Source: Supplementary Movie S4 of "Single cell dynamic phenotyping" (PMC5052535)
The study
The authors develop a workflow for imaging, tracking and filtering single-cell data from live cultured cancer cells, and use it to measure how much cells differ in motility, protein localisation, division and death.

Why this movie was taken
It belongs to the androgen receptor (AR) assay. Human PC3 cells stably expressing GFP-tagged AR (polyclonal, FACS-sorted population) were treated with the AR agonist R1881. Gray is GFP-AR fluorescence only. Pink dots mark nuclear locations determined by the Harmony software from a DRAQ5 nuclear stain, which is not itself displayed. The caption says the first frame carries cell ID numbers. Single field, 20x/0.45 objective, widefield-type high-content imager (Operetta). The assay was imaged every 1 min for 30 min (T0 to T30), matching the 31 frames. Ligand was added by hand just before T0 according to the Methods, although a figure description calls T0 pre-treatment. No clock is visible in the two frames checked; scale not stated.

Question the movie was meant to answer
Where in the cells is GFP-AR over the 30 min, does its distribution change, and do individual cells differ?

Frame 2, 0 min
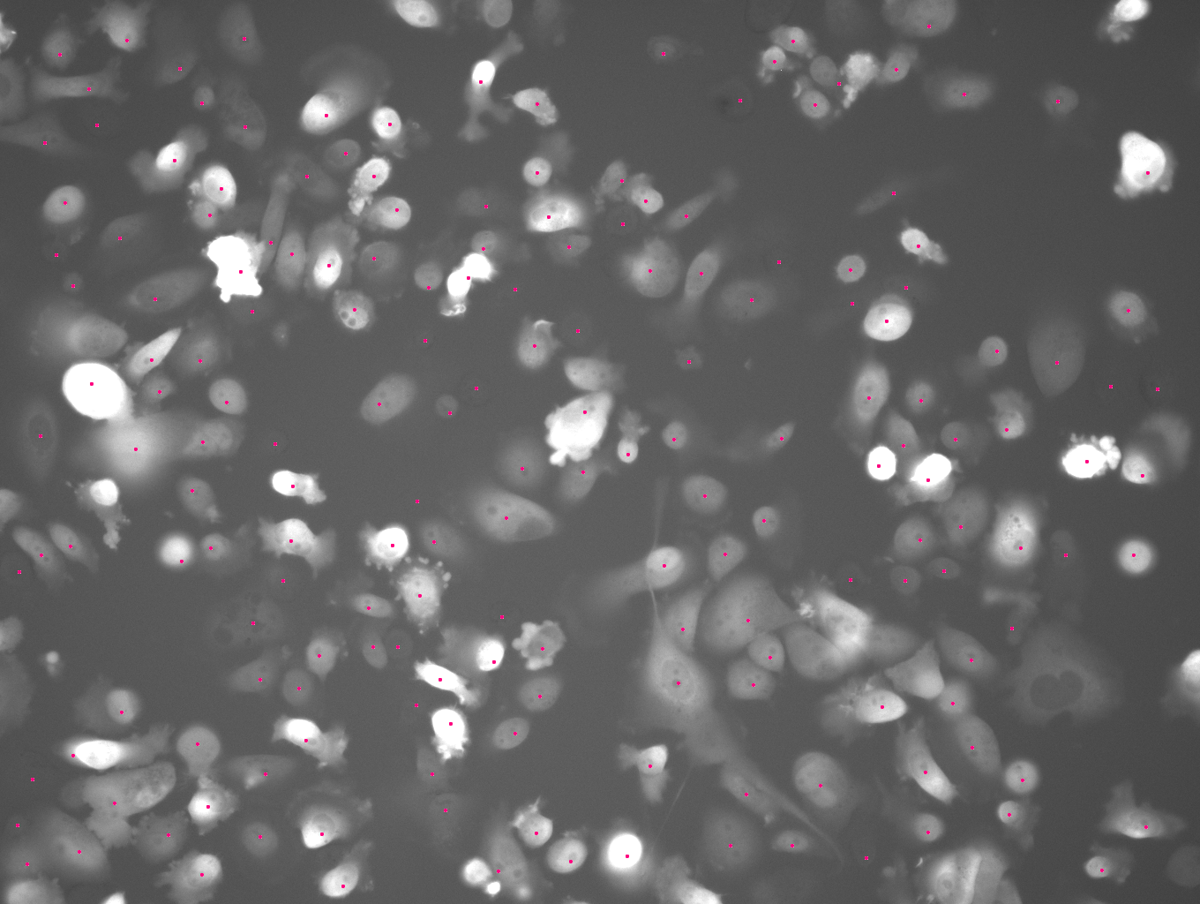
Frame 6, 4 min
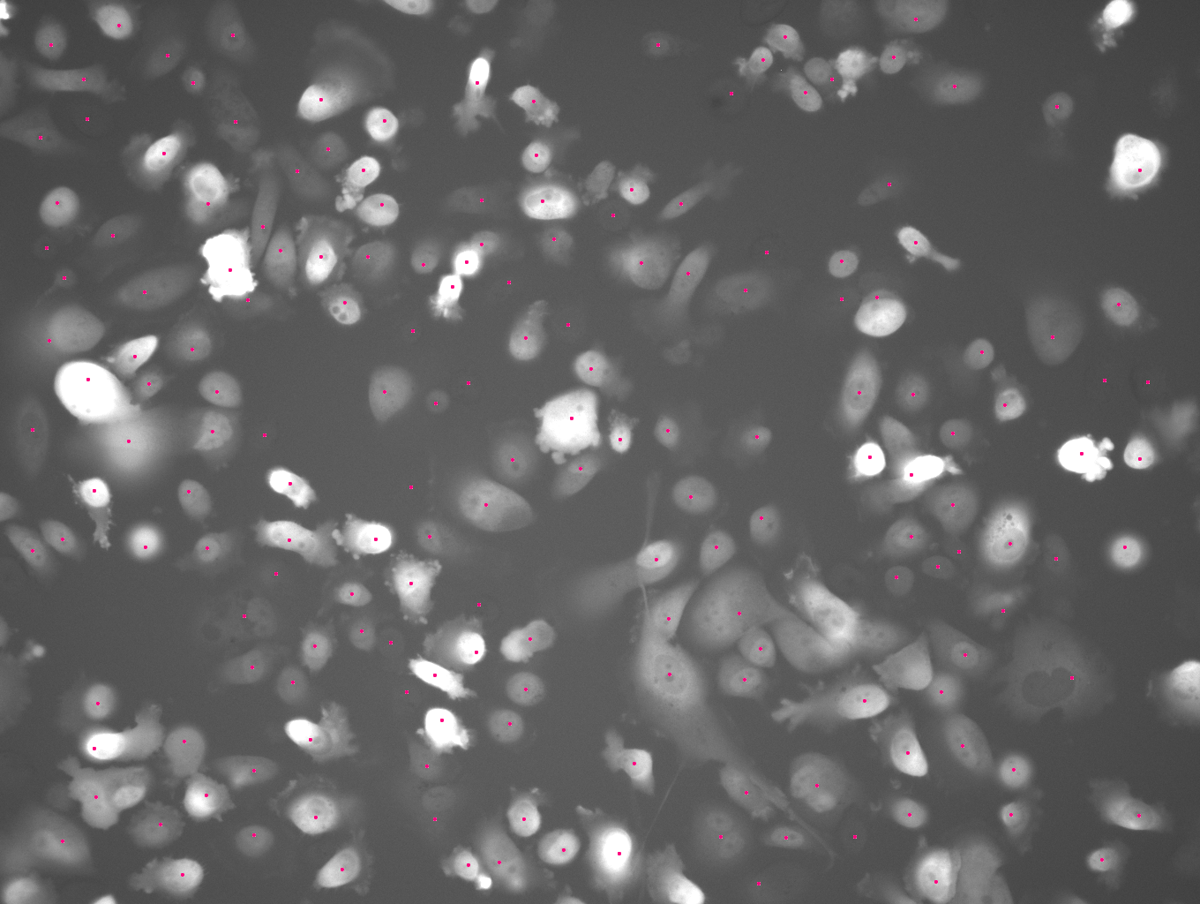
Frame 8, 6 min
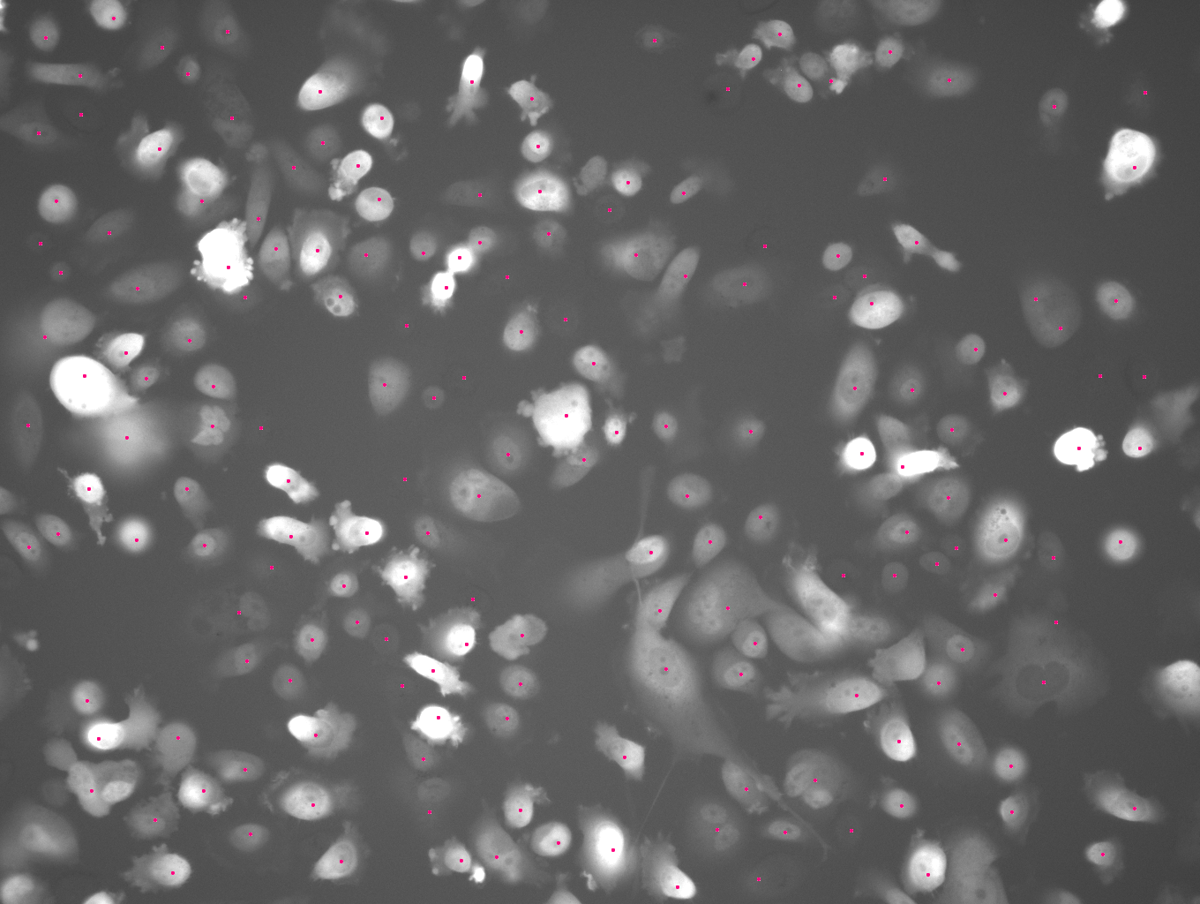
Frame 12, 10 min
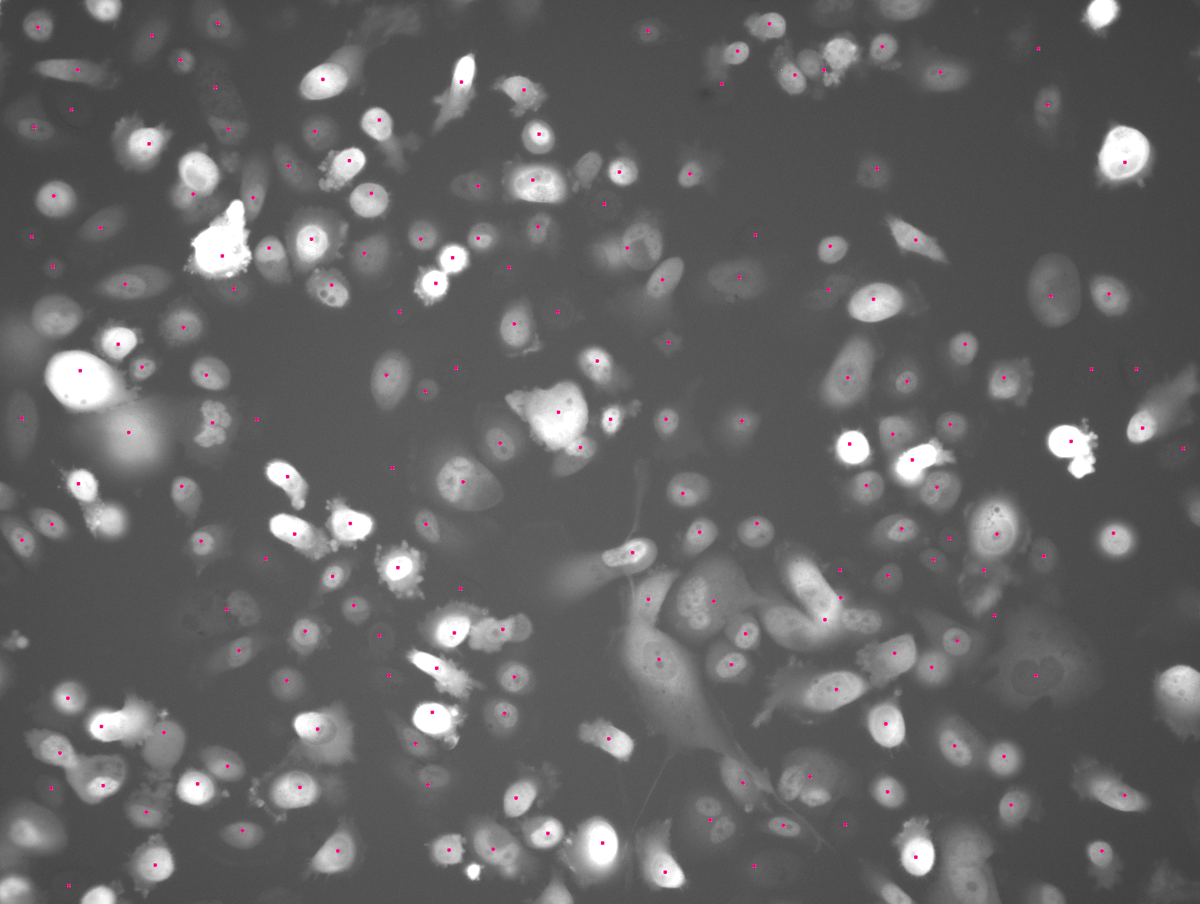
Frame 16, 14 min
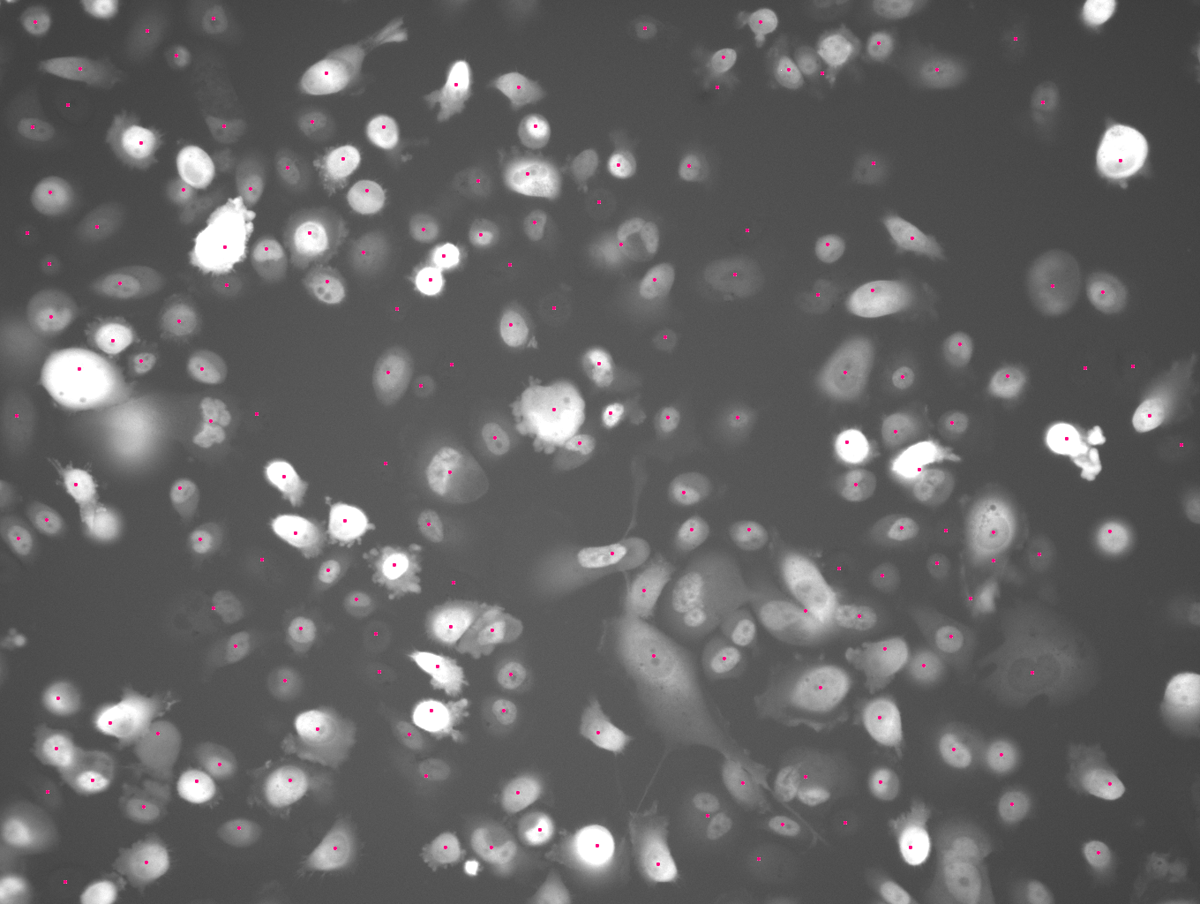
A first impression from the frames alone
The nucleus seems to narrow and crease as receptor accumulates, leaving a bright wedge inside it. Seen: the nucleus emerges by about 6 min as a broad mottled disc. From about 19 min it looks narrower and elongated, and a bright wedge or line persists inside it to the end while the surrounding cytoplasm fades and draws in. Inference: import alone predicts brightening at constant area, so part of the brightness gain could come from nuclear folding, compaction or height change as the cell loses spread tension. The wedge could be an envelope fold, two overlapping lobes, or receptor concentrated in a chromatin domain.

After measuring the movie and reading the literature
Nucleus narrows along a bright ridge already there
In one cell the nucleus becomes longer, thinner and bean-shaped over half an hour, but the bright line in it was already visible at the start, and most of the brightening matches receptor moving in from the surrounding cell body.

What cannot be tested comes first: the DNA channel for this cell, optical sections and untreated cells are not available, so the cause of the shape change is inferred.

The cell is number 106, a teardrop-shaped PC3 cell below and left of the large blebbing cell. In this 1 cell the nucleus does narrow. Between frames 12 and 20 its short axis falls from 30.7 to 25.3 px; its long axis grows from 45 to 52 px by frame 30, and the side facing the cytoplasm becomes concave. A GFP outline can shrink merely because cytoplasm fades, so I also measured between features inside the nucleus: far edge to ridge falls from 22 to 17 px and then holds. Narrowing is real, about 20%, and gradual from about frame 11.

The ridge is not produced by receptor accumulation. It lies beside the same nucleolus in 9 of 9 frames from 2 to 10. Its contrast against nucleoplasm falls from 1.5-1.6 to 1.08 at frame 23, although it recovers to 1.2-1.33 late. A thick edge or fold fits better than a receptor-rich chromatin domain, but is unproven.

Geometry adds a little brightness. Mean signal rises 43-48%, area falls 10-12% and integrated signal rises about a third, with roughly flat whole-cell signal. Import dominates.

Reshaping as the cell changes shape is the best reading, at about 60%. The paper's Figure 3d supports it: 1 of 1 displayed non-responder has a DRAQ5 nucleus that goes from oval to notched while the cell rounds. Timing partly opposes it. During most of the narrowing the footprint falls only 6%; the larger fall follows. Tilting of a bean-shaped nucleus therefore stays open. The Harmony dot also lies off-centre and disappears after frame 25.

The event is uncommon. Elongation above 1.2-fold occurs in 9 of 85 nuclei here, 3 of 39 in S5 and 5 of 139 in S1; elongation with creasing in 3 of 85, 0 of 39 and 2-3 of 139. The median nucleus does not narrow. An S5 nucleus with a similar bright rim became less indented.

Folded nuclei in rounded cells, and nuclei following a retracting boundary, are known (PMC8730821; PMC10308086). The paper's receptor section, as read, does not discuss nuclear shape. What is left is one more example and a modest caution about mean-intensity import scores.

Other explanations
Likelihoods are for a contribution and overlap.
(1) Apparent narrowing from cytoplasm fading: explains most GFP-area loss in frames 4-11. Against as the whole story: edge-to-ridge distance between two nuclear features shrinks 22 to 17 px. About 10% as whole explanation.
(2) Rotation or tilt of a pre-formed bean-shaped nucleus: fits narrowing, bright edge and the small footprint change in frames 12-20. Against: long axis grows 45 to 52 px and concavity deepens. Not excluded; about 30%.
(3) DRAQ5 or light-induced condensation: HeLa toxicity reported, 19% of cells, area loss over 50% hours later, and one Fig 4a cluster shrinks about 30% early. Against as main cause: area plateaus at about -10%, mottling and nucleoli persist. About 10%; dye, light, handling or thermal shift could trigger cell shape change, untested.
(4) AR in a chromatin domain: against, ridge precedes import and contrast falls until frame 23; for, contrast rebounds to 1.2-1.33 after frame 26. About 5-10%.
(5) Agonist or import drives reshaping: fraction narrowing is higher in S4 (9/85) than S1 (5/139), which is the direction it predicts, but readouts and durations differ. Against: Fig 3d non-responder. About 10%, no mock test.
(6) DRAQ5 object mismatch: Harmony dot sits 7-9 px toward the cytoplasm in most of frames 10-18 and is absent from frame 26. This goes against taking the GFP outline as the whole nucleus; a dim nuclear part outside it is not excluded.
(7) Focus or drift: neighbours remain comparably sharp and shaped. Unlikely.

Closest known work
Nearest: PMC8730821 (opened by keyword): nuclear shape follows the moving cell boundary, nuclei in rounded cells carry folds, rounding in trypsinized cells is attributed to the retracting boundary, centrosomes can make kidney-bean nuclei. Same: deformation and folding with lost spreading. Left as new: only one live PC3 example during an AR import assay, with cause untested. PMC10308086 (opened by keyword): excess lamina area permits many folded shapes in rounded or partly spread cells; no PC3 retraction. PMC4776155 (opened by keyword): GFP-AR import in PC3 over 20-30 min; no passage on nuclear reshaping returned. PMC13650492, PMC13378562 (not opened; abstracts): nuclear wrinkles from geometric change; lamina hyperwrinkling independent of cell shape in giant cancer cells, which goes against a universal spreading explanation.

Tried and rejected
Nucleolus tracking in a check followed the wrong spot and is discarded; frames 2-9 of a check lost the nucleolus and are discarded; checks (frames 10-31) and 29 (frames 2-10) are used. Frame 31 of a check had a displaced window, so frame 30 is the endpoint. Population tracking keeps 85/135, 39/56 and 139/205 nuclei, uses GFP in S4/S5 and DRAQ5 in S1, has no fade correction, and covers 18, 17 and 31 frames; fractions were not compared statistically. GFP area ratios of 0.51-0.61 probably include fading. 'Wedge forms with import' was tested and rejected. 'Narrowing tracks footprint loss' was checked on existing numbers and is not supported in time.

